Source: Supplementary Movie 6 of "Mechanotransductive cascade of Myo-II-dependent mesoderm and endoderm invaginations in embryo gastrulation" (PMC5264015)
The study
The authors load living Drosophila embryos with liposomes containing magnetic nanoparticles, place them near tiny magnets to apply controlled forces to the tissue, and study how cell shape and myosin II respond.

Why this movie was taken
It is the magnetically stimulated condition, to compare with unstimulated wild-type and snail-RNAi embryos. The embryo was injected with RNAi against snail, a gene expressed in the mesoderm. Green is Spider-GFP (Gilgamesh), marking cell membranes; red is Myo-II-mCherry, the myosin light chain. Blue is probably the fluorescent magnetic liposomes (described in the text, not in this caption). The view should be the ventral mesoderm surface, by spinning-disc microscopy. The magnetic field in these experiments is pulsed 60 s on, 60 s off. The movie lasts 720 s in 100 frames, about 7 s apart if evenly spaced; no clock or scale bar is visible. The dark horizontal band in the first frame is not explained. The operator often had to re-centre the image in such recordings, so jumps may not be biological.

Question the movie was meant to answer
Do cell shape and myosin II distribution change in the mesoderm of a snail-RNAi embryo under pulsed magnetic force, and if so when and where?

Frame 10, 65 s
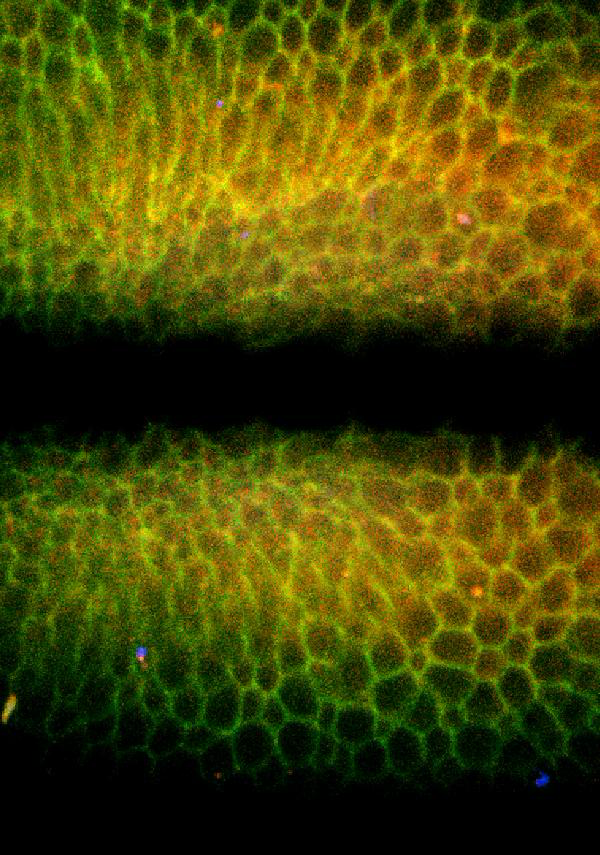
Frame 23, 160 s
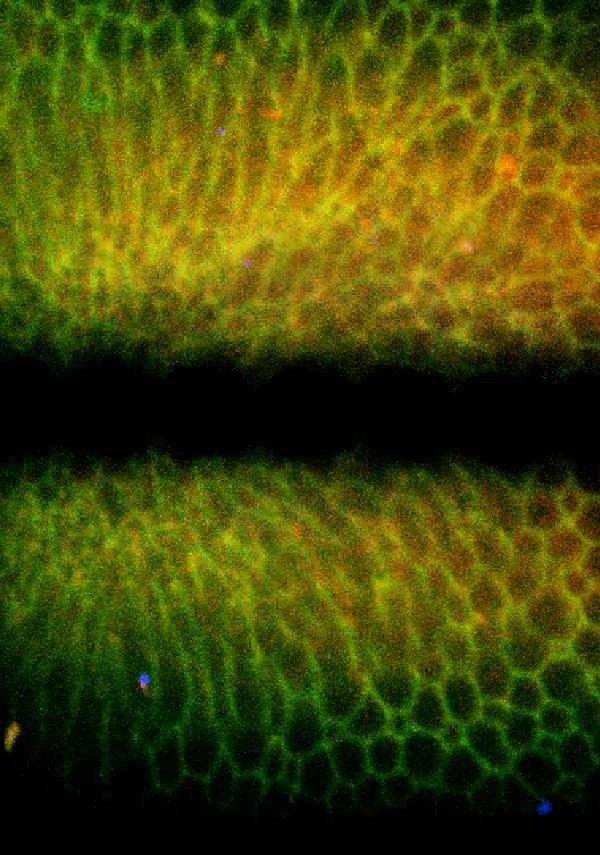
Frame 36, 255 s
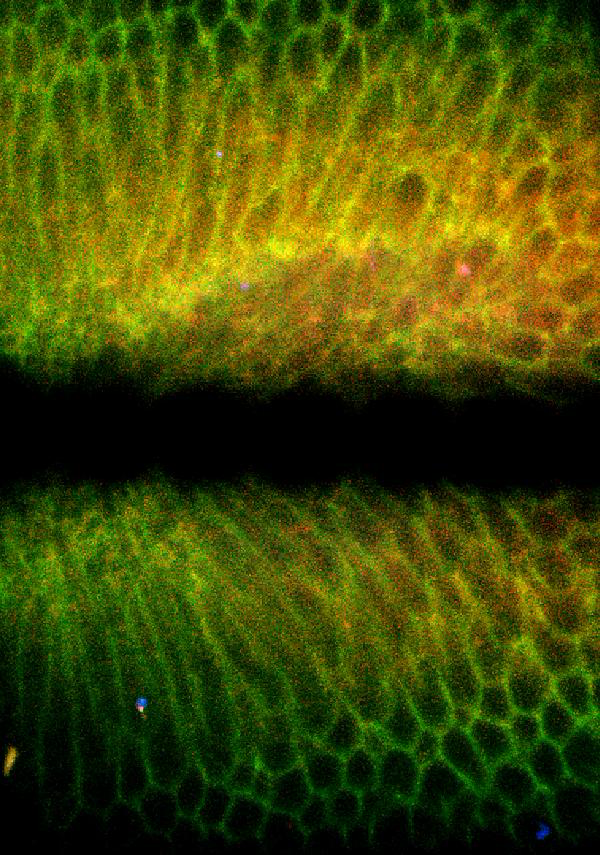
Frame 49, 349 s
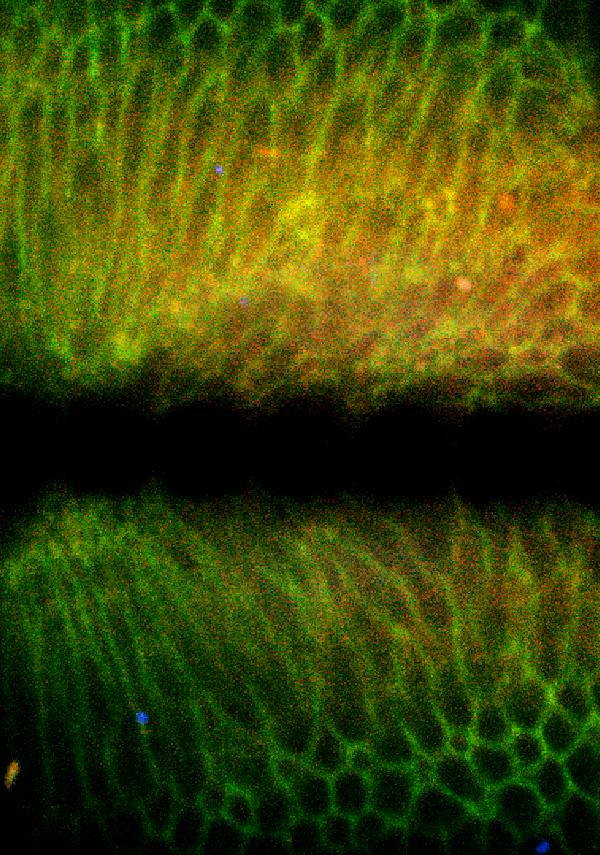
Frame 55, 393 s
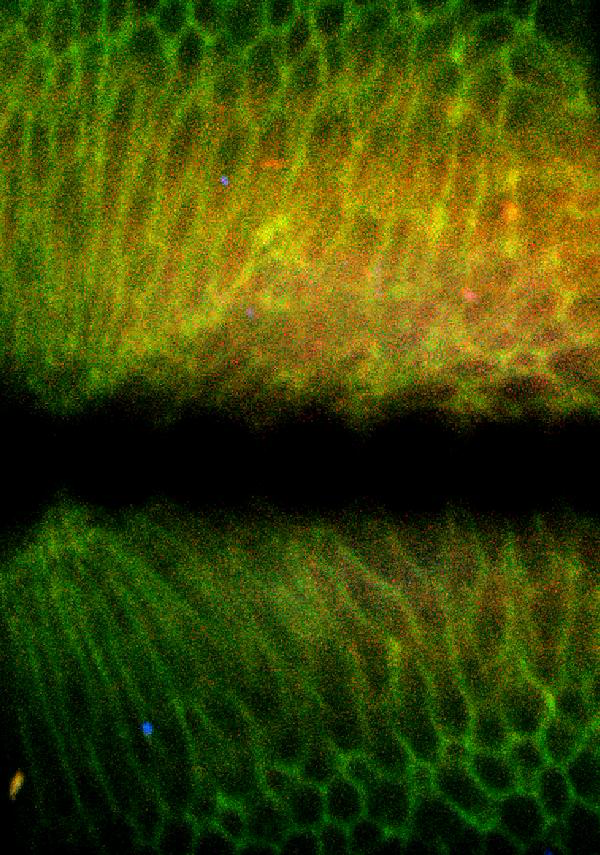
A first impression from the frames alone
Convergence in a snail-RNAi embryo persists after the magnets' shadow disappears, without visible recoil. Seen: the flanks close steadily, begin to slow before the shadow goes, then continue at a similar pace (about 0.5 cell diameters per minute before, about 0.6 after) and fade after 545 s. The study's unstimulated snail-RNAi embryo shows little convergence. Inference: the tissue may sustain a contraction that outlives the trigger, as expected of mechanically triggered Fog/Rho signalling. Incomplete knockdown or slow viscous relaxation would look much the same. The lack of a rate change at magnet removal argues against direct magnetic pull as the main driver.

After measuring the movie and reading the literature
Tissue keeps closing after magnets leave, then stops
In two of two magnetically stimulated snail-knockdown fly embryos examined, the two sides of the belly tissue kept moving together for minutes after the magnets' shadow left the image; what drives this was not tested here, and the paper already reports that one brief magnetic pulse is enough to start a lasting contraction.

In a normal fly embryo, belly cells pulse, gather myosin, constrict and fold inward. Without Snail they do not. The authors pull on liposome-loaded cells with micro-magnets and report that this restarts the process. The first reader saw the flanks of Movie 6 keep closing after the magnets' shadow disappears and suggested a contraction that outlives its trigger.

What is untested comes first. There is no field log, no Snail measurement in this embryo and no block of Fog or Rho kinase at removal, so the cause cannot be told from the movies.

What is seen: with drift cancelled, the flanks closed at about 38 px/min early (just over one cell spacing per minute), slowed to 20.8 +- 1.6 before the shadow left, and closed at 21.5 +- 2.5 just after and 18.9 +- 2.7 in frames 63-68 (longer-lag check). Closing began to fade near 490 s, reached zero at about 610 s and then reversed slightly. Movie 11 also kept closing after its shadow left, so the persistence holds in 2 of 2 stimulated snail-RNAi movies. It is absent in 2 of 2 unstimulated ones, though these are zoomed views.

Several measurements go against a simple reading. At the swap the left half slowed (33.4 to 24.2) while the right half sped up (8.3 to 18.8), so the equal average is partly a coincidence. The tissue jumped 50-60 px while two specks stayed put, and focus and exposure changed, so a brief recoil could be hidden. The stimulated snail-twist embryo, which should lack the Fog response, also closed weakly after its swap, at 4-8 px/min.

The source paper already makes the claim. It says one pulse is sufficient, and Supplementary Fig. 6c shows cells constricting, gaining myosin and folding after a single 60 s pulse, in 6 of 9 embryos. Supplementary Fig. 3c shows what appears to be this embryo with and without the shadow. I found no rate across removal. Several figures, including Supplementary Fig. 7, were known only from their legends.

Active contraction triggered by the stimulus remains the best guess, about 50%. Residual Snail, imaging geometry and ectodermal pushing remain. Ectoderm moves ventrally even when mesoderm cannot constrict (PMC8896829), so closing flanks alone do not prove mesodermal contraction.

The late separation is the only part not found in the paper. It occurred in 1 of 2 movies and could be focus or curvature. The finding is real but ordinary within this paper, and I score it low.

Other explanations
1. Residual Snail, ordinary weakened gastrulation: about 17%. For: knockdown unmeasured here; midline and stretched flanks look like a normal furrow's. Against: 2 of 2 unstimulated sna RNAi movies barely move; the paper's N=12 do not stabilise myosin or invaginate.
2. Ectoderm moving ventrally without mesoderm constriction: about 15%, and likely a contributor. For: PMC8896829 reports this movement when ventral cells cannot constrict or are relaxing; weak closing in sna twi Movie 8. Against: strong midline membrane and myosin signal here; Movie 8 is about three- to five-fold slower just after its swap.
3. Rolling, focus or curvature: about 12% as main cause, and could explain the late reversal. For: 50-60 px tissue shift with stationary specks, and opposite left/right changes. Against: the differential measure cancels translation and is consistent over many frames within each segment.
4. Direct magnetic pull after the swap: about 3%. For: no field log. Against: the authors state forces need nearby micro-magnets.
5. Passive viscous relaxation: about 3%. Against: it should open the flanks, not close them for minutes.

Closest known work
PMC5264015 (source, opened): the same finding, shown more directly by one pulse (6 of 9 embryos); it gives no closing rate across removal in what I read. PMC8896829 (nearest other paper, opened, passages): acute Rho1 inhibition relaxes early furrows, late furrows continue without myosin, and ectoderm moves ventrally regardless; differs in genotype and in removing myosin activity rather than the trigger. PMC5693868 (opened, passages): Brd-mutant furrows form, then unfold; a resemblance only for the late separation. PMC7717907 (abstract only): optogenetic Rho1 activation recapitulates early ventral deformations. The earlier indentation rescue is known here only as reference 18 of the source; not found by search. Left as new: only the rates across removal, and a late stop with slight separation in one embryo.

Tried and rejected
Drift as the cause: field, band and specks drift about 15 px/min; the difference measure removes it. Recoil at the swap: none resolved (+11 px closing), but the cut hides the first moments. The step at frames 62-63 and flicker at frame 77 do not displace tissue. A cross-movie strain calculation stopped on a missing file, so Movie 8 was measured by direct matching and Movies 5 and 10 only by their gradients. Cell spacing is approximate. Not tested: a 120 s field rhythm in the rate, wild-type closing rate, myosin intensity over time (exposure changes at the swap).

